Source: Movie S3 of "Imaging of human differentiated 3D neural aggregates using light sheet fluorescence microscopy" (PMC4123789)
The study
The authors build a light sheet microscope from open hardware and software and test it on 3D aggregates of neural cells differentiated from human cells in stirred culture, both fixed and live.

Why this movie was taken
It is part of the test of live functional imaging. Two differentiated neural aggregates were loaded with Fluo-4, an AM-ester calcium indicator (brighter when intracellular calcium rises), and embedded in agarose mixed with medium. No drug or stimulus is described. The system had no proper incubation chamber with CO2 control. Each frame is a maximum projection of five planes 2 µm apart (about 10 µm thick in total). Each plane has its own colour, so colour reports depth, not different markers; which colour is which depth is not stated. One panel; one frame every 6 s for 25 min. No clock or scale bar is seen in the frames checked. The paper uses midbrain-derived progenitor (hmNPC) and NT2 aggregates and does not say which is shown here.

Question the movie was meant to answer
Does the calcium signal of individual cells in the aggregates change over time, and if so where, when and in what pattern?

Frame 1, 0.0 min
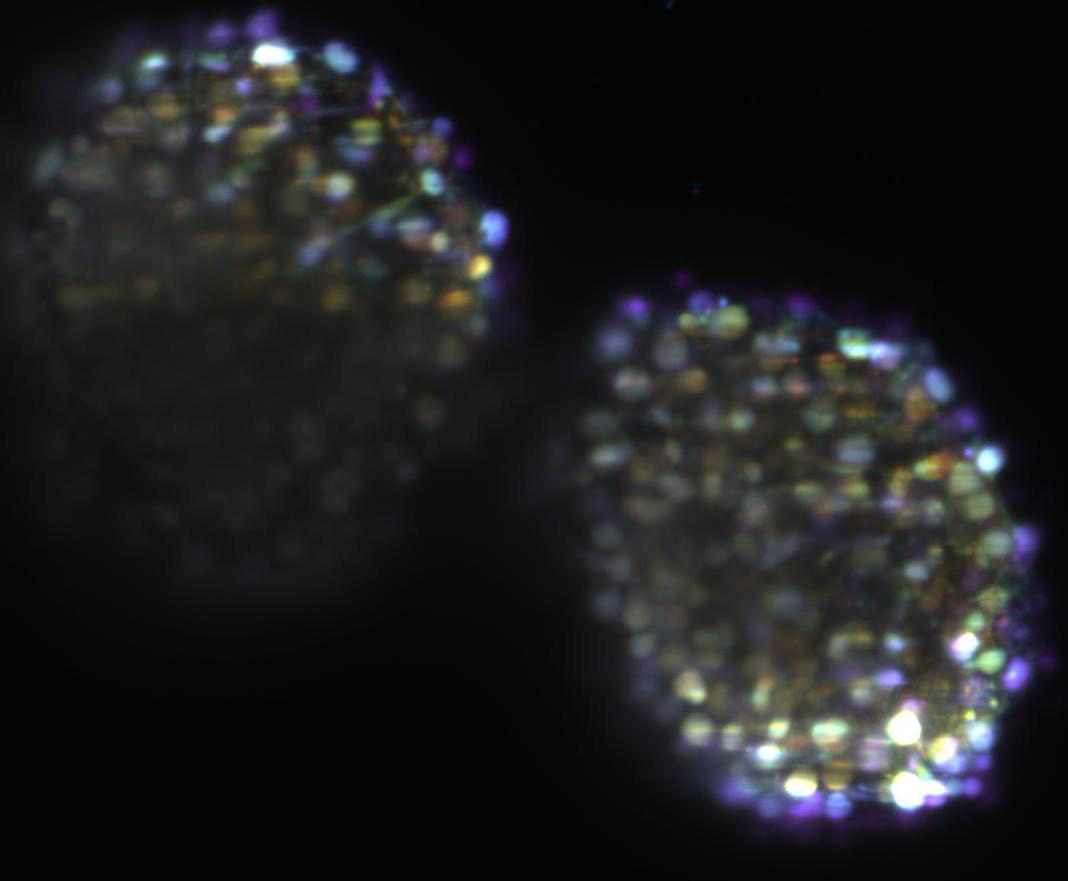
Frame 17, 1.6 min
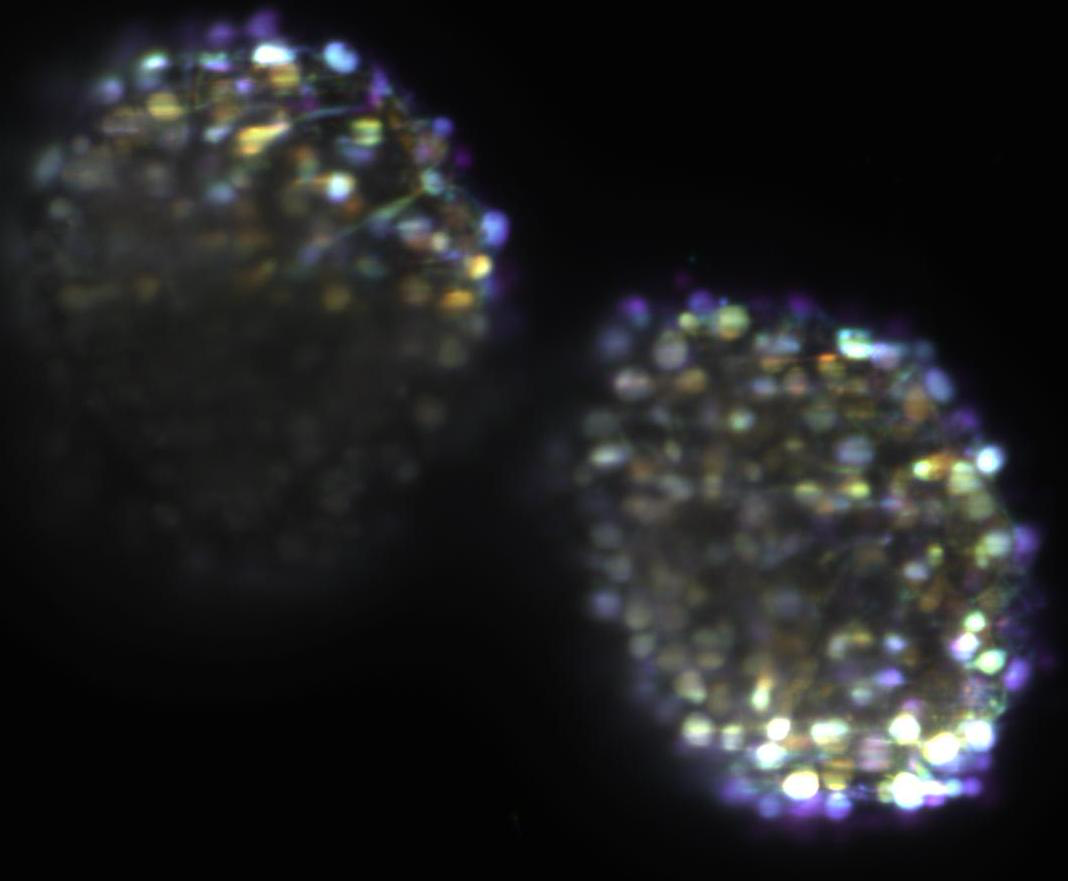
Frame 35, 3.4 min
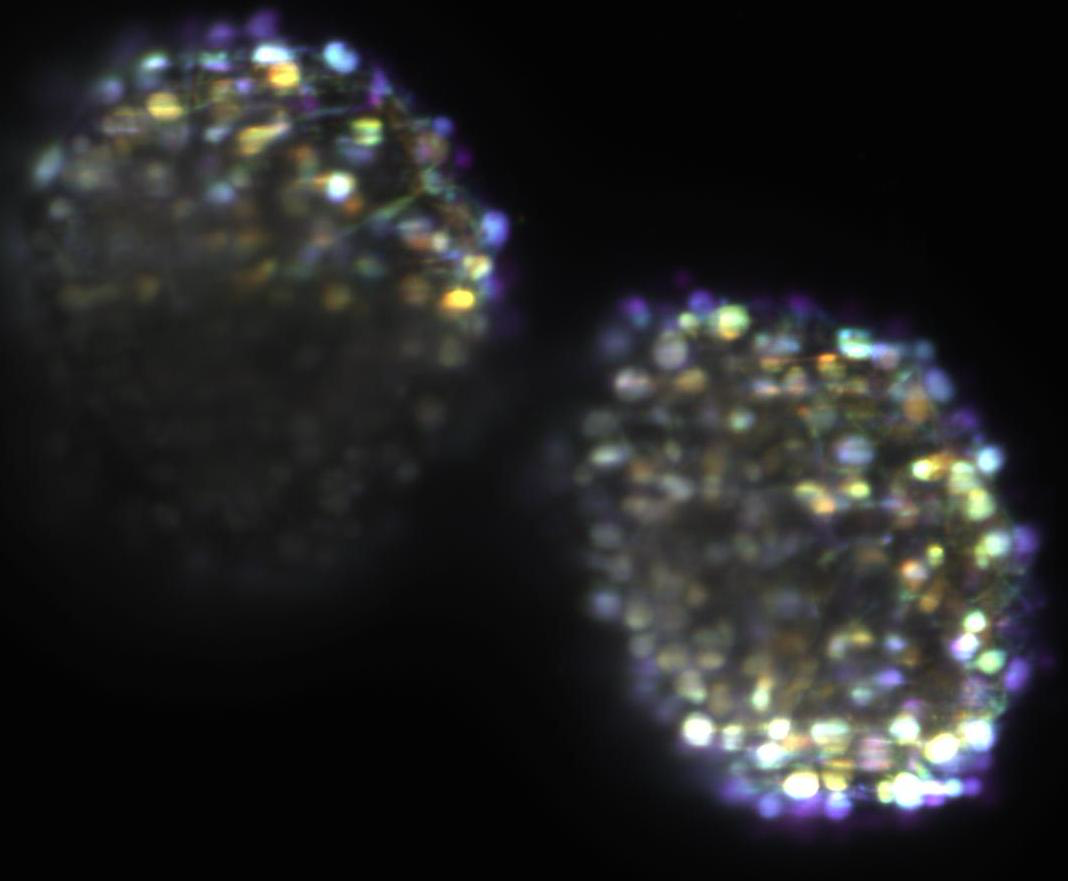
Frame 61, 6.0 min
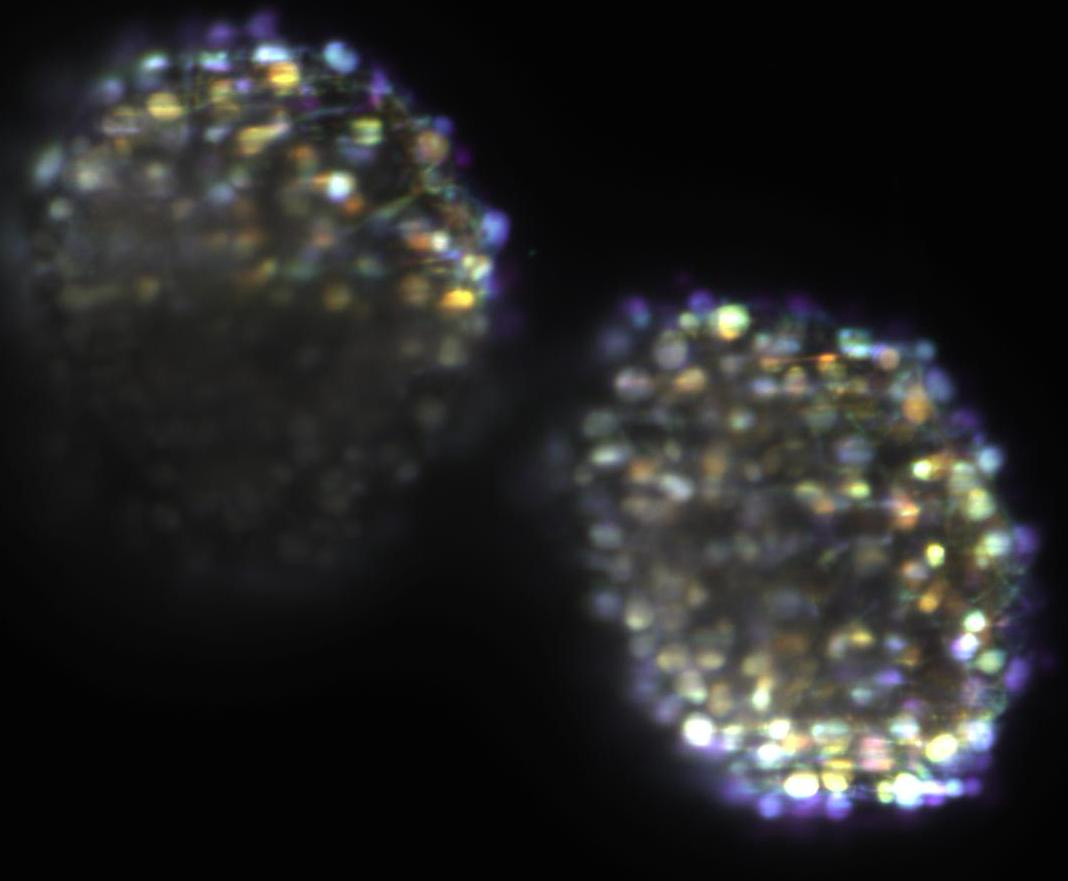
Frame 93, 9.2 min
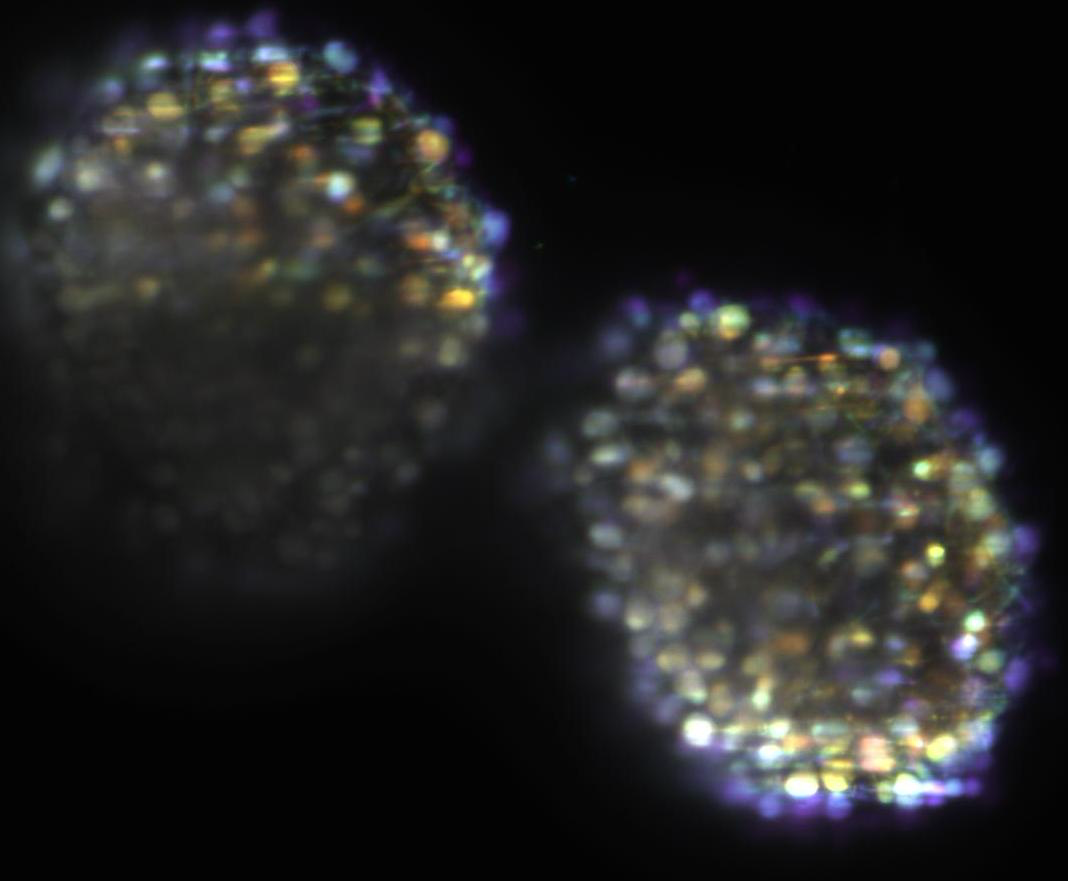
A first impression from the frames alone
Cells in the probable shadow go through a similar climb and transient sequence, but minutes later. Frames: lit cells brighten from the first minutes, then fade. Dim-half cells keep brightening to the end, so the sharp brightness step across the larger aggregate is much weaker by 25 min. The earlier measurements put the median transient time near 4 to 5 min in lit regions and 13.3 min in the dim half (only nine events). Inference: if the dim half is shadowed by the smaller aggregate, this is an unplanned light-dose comparison, and the recorded calcium activity may be partly a response to cumulative light. Dye loading, depth or a change in light reaching this half could also delay it.

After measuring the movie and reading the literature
Shadowed cells show calcium spikes minutes later
In one film of two balls of human neural cells carrying a calcium dye, the 14 of 75 cells in a probably shaded half that showed a clear flash did so about ten minutes later than well-lit cells, which could mean the imaging light drives some of the activity, but this was not tested.

The deciding experiments, changing laser power, illumination side or a dark wait, cannot be run on one finished film, so the cause is untested. The delay itself can be counted.

Two human neural aggregates loaded with Fluo-4 were filmed for 25 min. The lower half of the larger one is dim, and its rows roughly match those of the smaller aggregate to its right. With the horizontal light sheet drawn in Figure 1, a sideways shadow is likely. The side of light entry is inferred.

Lit regions brighten for minutes and then fade; the dim half keeps climbing, and 88% of its 75 cells are brightest in the last minute. Clear transients occur in 45 of 102 lit cells, 87 of 217 in the smaller aggregate and 14 of 75 dim cells, with medians of 3.0, 4.0 and 13.4 min. Before 7 min, 36 of 45, 71 of 87 and 0 of 14 had fired. Inverted traces produce 2 false dim cells against the 14, and added early events in the dim half are mostly recovered. At stricter cuts only 7 or 5 dim cells remain, still late. Most dim cells show no clear transient, so a shared sequence is shown only for a minority.

Light acting on dye-loaded cells is my leading explanation, at about 50%. Cells of the smaller aggregate at the same heights are early, and cells within 40 rows of the edge differ in event time (5 lit, 4 dim, p=0.016).

Several measurements go against it. Five lit cells at the right rim, closest to the presumed source, are as late as dim ones. The early climb falls smoothly down the larger aggregate, and a row trend beats a step at the edge; event time does not favour a step either. Brightness predicts timing weakly inside the dim half and the smaller aggregate. Dim cells are at higher relative fluorescence before the event. A gradient of loading or cell state therefore keeps about 30%. Extra light reaching the dim half over time may add to the climb but cannot create single-cell peaks.

The paper calls the events spontaneous and attributes their end to missing CO2 control. Figure 5A shows climb, spike and fall in what looks like the smaller aggregate; no lit-dim comparison is plotted. Dye-induced spikes are known, and imaging-induced transients are known to me only by title. What is left as new is the shadow comparison within one film.

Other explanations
1) A gradient of dye loading, oxygen or cell state across the larger aggregate, shadow coincidental: about 30%. For: smooth row trends in event time and climb fit as well as or better than a step; row trend inside the lit half (rho 0.32, p=0.03); neighbouring lit cells share timing (p=0.0005); late right-rim cells. Against: dim rows coincide with the neighbour; no such trend in the smaller aggregate; near-edge difference in event time (9 cells only); depth from edge does not order time in lit or dim, though weakly in the smaller one (rho 0.23, p=0.036).
2) More light reaches the dim half as the neighbour fades or clears, plus bleaching of the lit half: about 10% as whole story, plausible as part. For: haze beside the dim half also rises, 15.6 to 25.6. Against: cannot make discrete late peaks; fold rise varies 1.41-2.43 between cells (5th-95th percentile).
3) Same rise everywhere, bleaching only where lit: about 5%. Explains the late fade, not the shift of brief events.
4) Detection bias, noise, drift, saturation: under 5%; residual worry is only 5-7 dim cells at the strictest cuts.
5) A travelling wave: under 5%; dim neighbours no more alike than chance (p=0.56, n=14, low power), but lit neighbours are alike, so a local wave within the lit half is not excluded.

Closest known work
Nearest opened: PMC2835761 (passages): Fluo-4 AM and BAPTA dyes induce calcium spikes tens of seconds wide in rat SCN neurons (18% of 2639 cells spiked). Same: calcium-dye loading can produce apparently spontaneous spikes. Differs: passages read attribute it to the dye, not to light dose; no shadow. PMC11567556 (passages): light-dose-dependent damage and ROS from dye excitation in 3D enteroids; same idea of imaging dose, but RNA and function readouts; I found no calcium timing. PMC2324058 (passages): a 15 ms focused femtosecond pulse starts calcium oscillations in Fluo-3 GH3 cells; targeted strong stimulus, not routine imaging. Nearest by topic but NOT opened: Knight 2003, 'Live cell imaging using confocal microscopy induces intracellular calcium transients and cell death', and Lavi 2003 (visible light raises cardiac-cell calcium), seen only as titles in the reference list of PMC11567556. PMC5671755 (abstract only): spontaneous transients in human midbrain stem cells, supporting the authors' reading. Left as new: a lit-versus-shaded timing comparison inside one light-sheet calcium movie; not found in 8 searches.

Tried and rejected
Strict reciprocity (time x brightness constant): not established; log-log slope -0.3 to -1.9 by proxy and region. Distance from presumed light entry as dose: fails in the smaller aggregate and at the lit right rim. Sharp step at the shadow edge: not separable from a row trend for events, and the row trend is preferred for climb. Horizontal stripe strength as a sign of light side: stronger toward the right in both aggregates (0.084 versus 0.055; 0.086 versus 0.047), compatible with light from the right but also with better focus there. Depth below surface: weak. Late decay as light meter: confounded by the climb (dim still rising, -1.79 %/min). Detection bias: not the main cause. Movies 4 and 1: no calcium signal.

